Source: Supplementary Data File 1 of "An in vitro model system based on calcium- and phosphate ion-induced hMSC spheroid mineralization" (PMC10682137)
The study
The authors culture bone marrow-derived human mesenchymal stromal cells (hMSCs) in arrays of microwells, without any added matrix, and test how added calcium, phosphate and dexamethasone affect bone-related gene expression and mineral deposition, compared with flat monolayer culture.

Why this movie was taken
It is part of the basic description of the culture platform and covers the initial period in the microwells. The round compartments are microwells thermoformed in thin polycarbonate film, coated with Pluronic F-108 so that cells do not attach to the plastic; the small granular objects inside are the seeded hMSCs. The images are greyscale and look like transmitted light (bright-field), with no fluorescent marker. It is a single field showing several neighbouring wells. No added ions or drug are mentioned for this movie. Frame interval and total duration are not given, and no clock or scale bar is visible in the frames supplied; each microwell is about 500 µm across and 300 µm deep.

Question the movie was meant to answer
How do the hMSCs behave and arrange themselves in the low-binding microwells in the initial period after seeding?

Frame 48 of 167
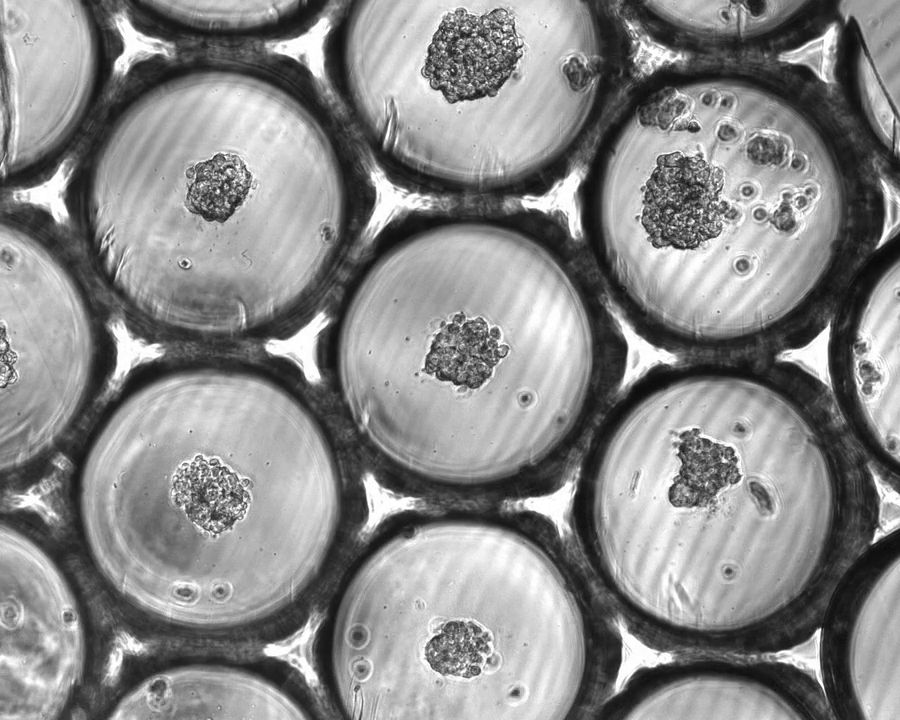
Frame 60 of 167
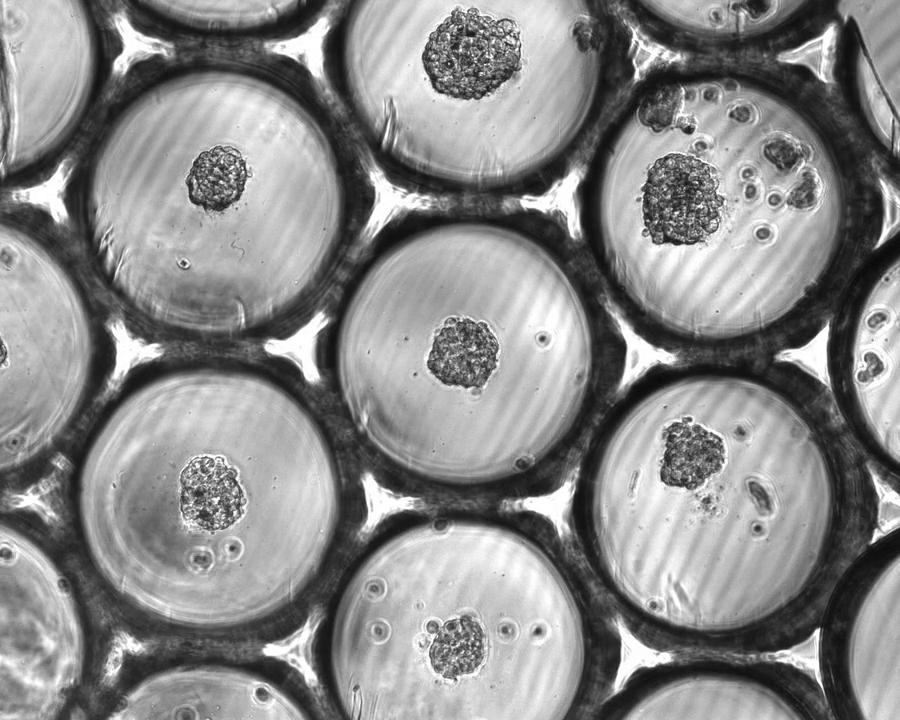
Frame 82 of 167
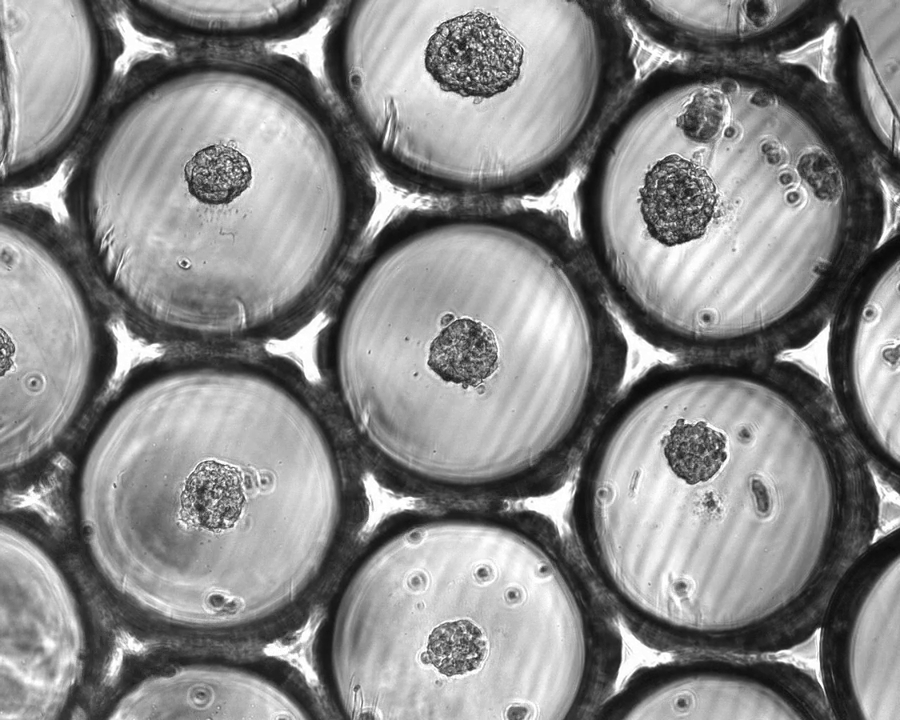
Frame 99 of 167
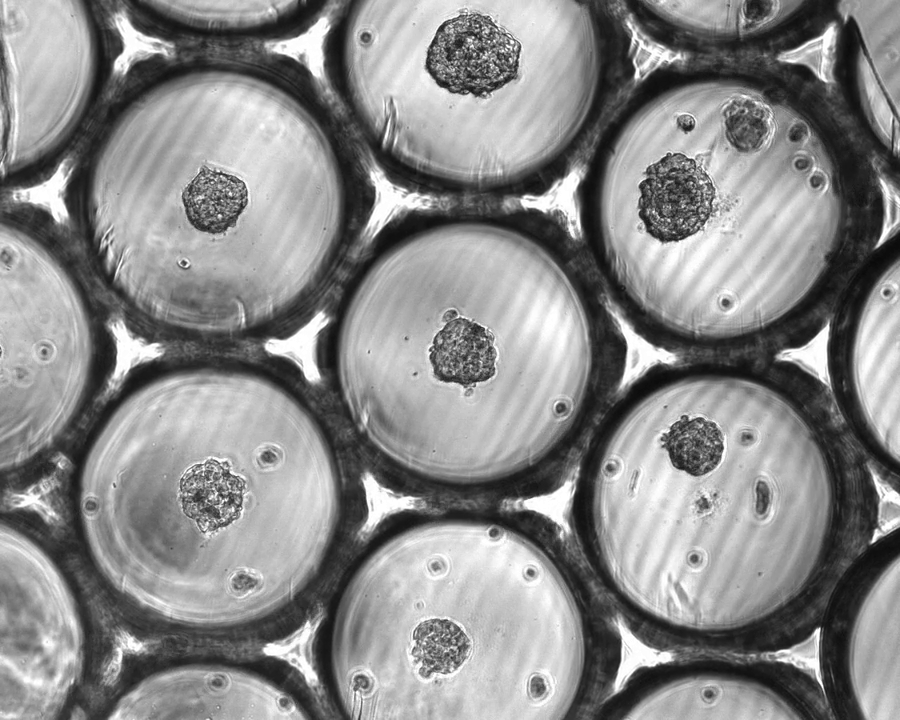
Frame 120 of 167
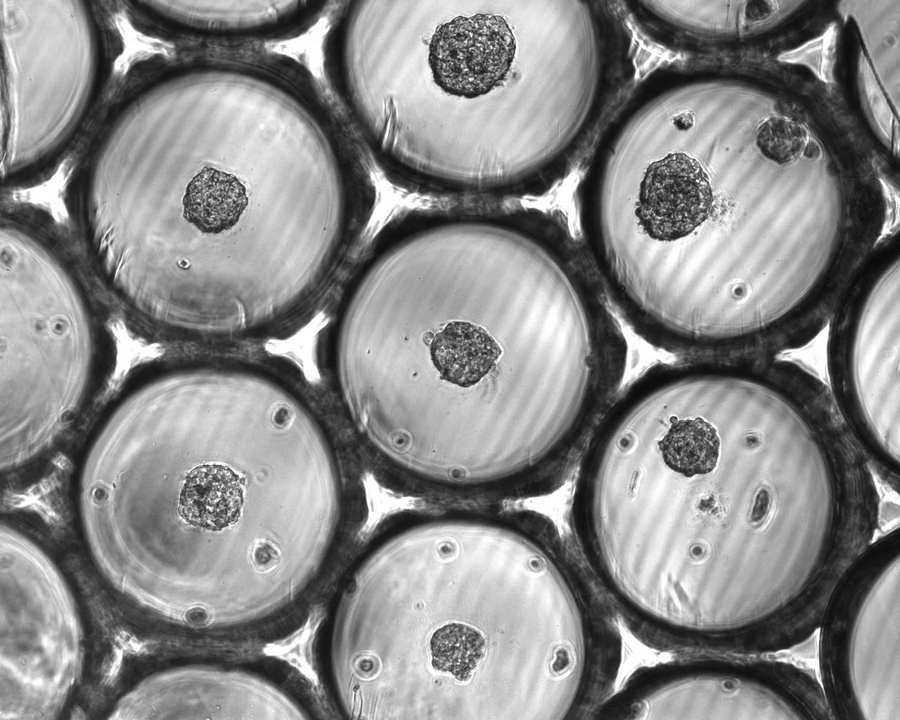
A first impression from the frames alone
Spheroids creep off-centre slowly, then return toward the centre in one image step; the slow phase may share its direction with loose-cell drift in two wells. Seen: the upper left body creeps toward one wall from about frame 48 to 95, then is back near the well centre at frame 99. The lower right body also appears to work its way off-centre over a long period, in a similar direction, before its smaller return around frames 129-133. The lower central body creeps in a partly different direction and returns around frames 103-110. The returns come at different times, so one jolt to the plate does not explain them. Inference: a weak steady force (flow, or cell traction on imperfect Pluronic) moves the body up the concave floor, and gravity brings it back when an anchor fails. This adds to the notes the possible overlap with the direction of loose-cell drift, and the possibility that the lower right body belongs to the same slow-then-fast pattern. Traction and flow make different predictions: traction directions should differ between wells, whereas flow should be shared.

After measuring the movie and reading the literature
Two cell balls leave centre, then snap back
In two of seven wells a ball of human stromal cells moved off-centre over several images and returned to the middle within one image interval; a temporary grip on the supposedly non-stick floor is a likely cause but was not tested.

The tests that would settle the cause (inert beads, faster imaging, a myosin inhibitor, adhesion staining) cannot be run on this file. What follows separates what is seen from what is inferred.

Spheroids in low-binding wells are expected to rest at the lowest point. In 2 of 7 wells here a spheroid leaves it and comes back within one image interval. The file holds 40 distinct images, each repeated four or five times, so the speed of return is known only as 'under one interval', of unstated length.

The upper left spheroid moves about 30 px (60 um) off-centre and returns 28 px in one interval, straight at the centre and without changing area. Its outward move is not a uniform creep: most of it took three intervals, then it nearly stalled. The lower central spheroid creeps about 20 px over four intervals and returns 21 px in the next; it had already made an 11.6 px step earlier. The lower right case is only partial: it starts during compaction, and its return is off-axis and incomplete. Upper right stays displaced, and three wells stay centred late on.

The first reader offered flow or traction. Loose cells do share a drift toward the upper right, itself unexplained. In lower central the body went left while loose cells went up and right, which speaks against flow there. Elsewhere the comparison is weak: the upper right body barely moved in the window, upper left has mostly fixed marks to compare with, and in lower right cells and spheroid both went up. Four creep directions do not establish or exclude a common one (p 0.17). Flow is less likely but not excluded.

Traction gains support from one well. While displaced, the upper left spheroid has streaks under its trailing edge and a protrusion in front, a thread shifts along behind it, and a tapered tip remains after the return. These were not seen clearly in lower central. Patchy adhesion that holds or pulls the body and then fails is my best account, at about 60%. Gravity, elastic recoil and a jolt as trigger cannot be told apart.

The one other usable movie shows a single off-centre spheroid without creep-and-return, a weak negative. The source passages, Figs 1, 2 and 9 and the supplement read do not report the behaviour. Among papers opened, PMC7001941 already describes aggregates moving on their own; the probably closest paper could not be opened. What is left as new is small: two events in one movie, and a hint that the coating may not be fully non-adhesive.

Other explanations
Medium flow as the driver: about 15%. For: loose cells share an up-right drift, spheroid and loose cells both go up in lower right, and four creep directions are too few to exclude a shared one. Against: clear mismatch in 1 well (lower central). The upper right mismatch is weak, since that body moved only about 6-8 px in the window. Upper left is uninformative: its tracked objects are mostly fixed marks. Debris near the middle of lower right shifted only a few px while the body was 50-60 px away, but it may be stuck, and it moved up to about 10 px once the body came back.

Plate jolt or stage vibration as trigger of release: about 15%. The two clear returns fall in different intervals and other wells do not jump with them, but a jolt could free one body that was about to slip. Repeated stage jerks might also explain the loose-cell drift; not tested.

Compaction or shape change: about 5% for the two clear wells (area constant across the return), about 40% as a major part of lower right.

Elastic recoil instead of gravity: cannot be separated at this interval; it belongs to the adhesion account.

Segmentation, field drift or splice artefact: under 3% for the two clear wells, where the shift is obvious by eye against fixed marks; substantial for the 8-12 px excursions elsewhere.

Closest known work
Nearest paper opened: PMC7001941 (passages). Glioma aggregates on PEG gels have a motion of their own, modelled as random. Same: whole aggregates move on a weakly or non-adhesive surface. Different: flat gel, other cells, and no one-step return in the passages read.
PMC13248798 (opened in passages): cell adhesion and migration drive a revolving assembly with microgels, including MSCs. Related traction idea; no slip-back in those passages.
PMC11285874 and PMC5691206 (opened in passages): spreading of aggregates on adhesive surfaces.
PMC6304987 (NOT opened): 'Spontaneous migration of cellular aggregates from giant keratocytes to running spheroids', title seen in a check. Probably the closest; stick-slip there is only recalled, not checked.
What is left as new: a move off-centre and a one-interval return of hMSC spheroids in a coated microwell, 2 of 7 wells. Ten searches did not find it, but the closest paper is unread.

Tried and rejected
First track used wrong well centres (about 60 px off in y) and clipped bodies; refitted. Rigid texture matching could not separate rolling from sliding. The thread row in a check and several entries in a check locked onto other marks, so the thread claim rests on the pictures in checks plus the consistent points of a check. Largest-object tracking failed early in upper right. Patch registration in mmc6 was unreliable early. Shared creep direction: tested, not established (p 0.17). Flow versus traction by loose-cell direction: clear in 1 well, weak in 1, partly opposite to my reading in lower right, uninformative in upper left.

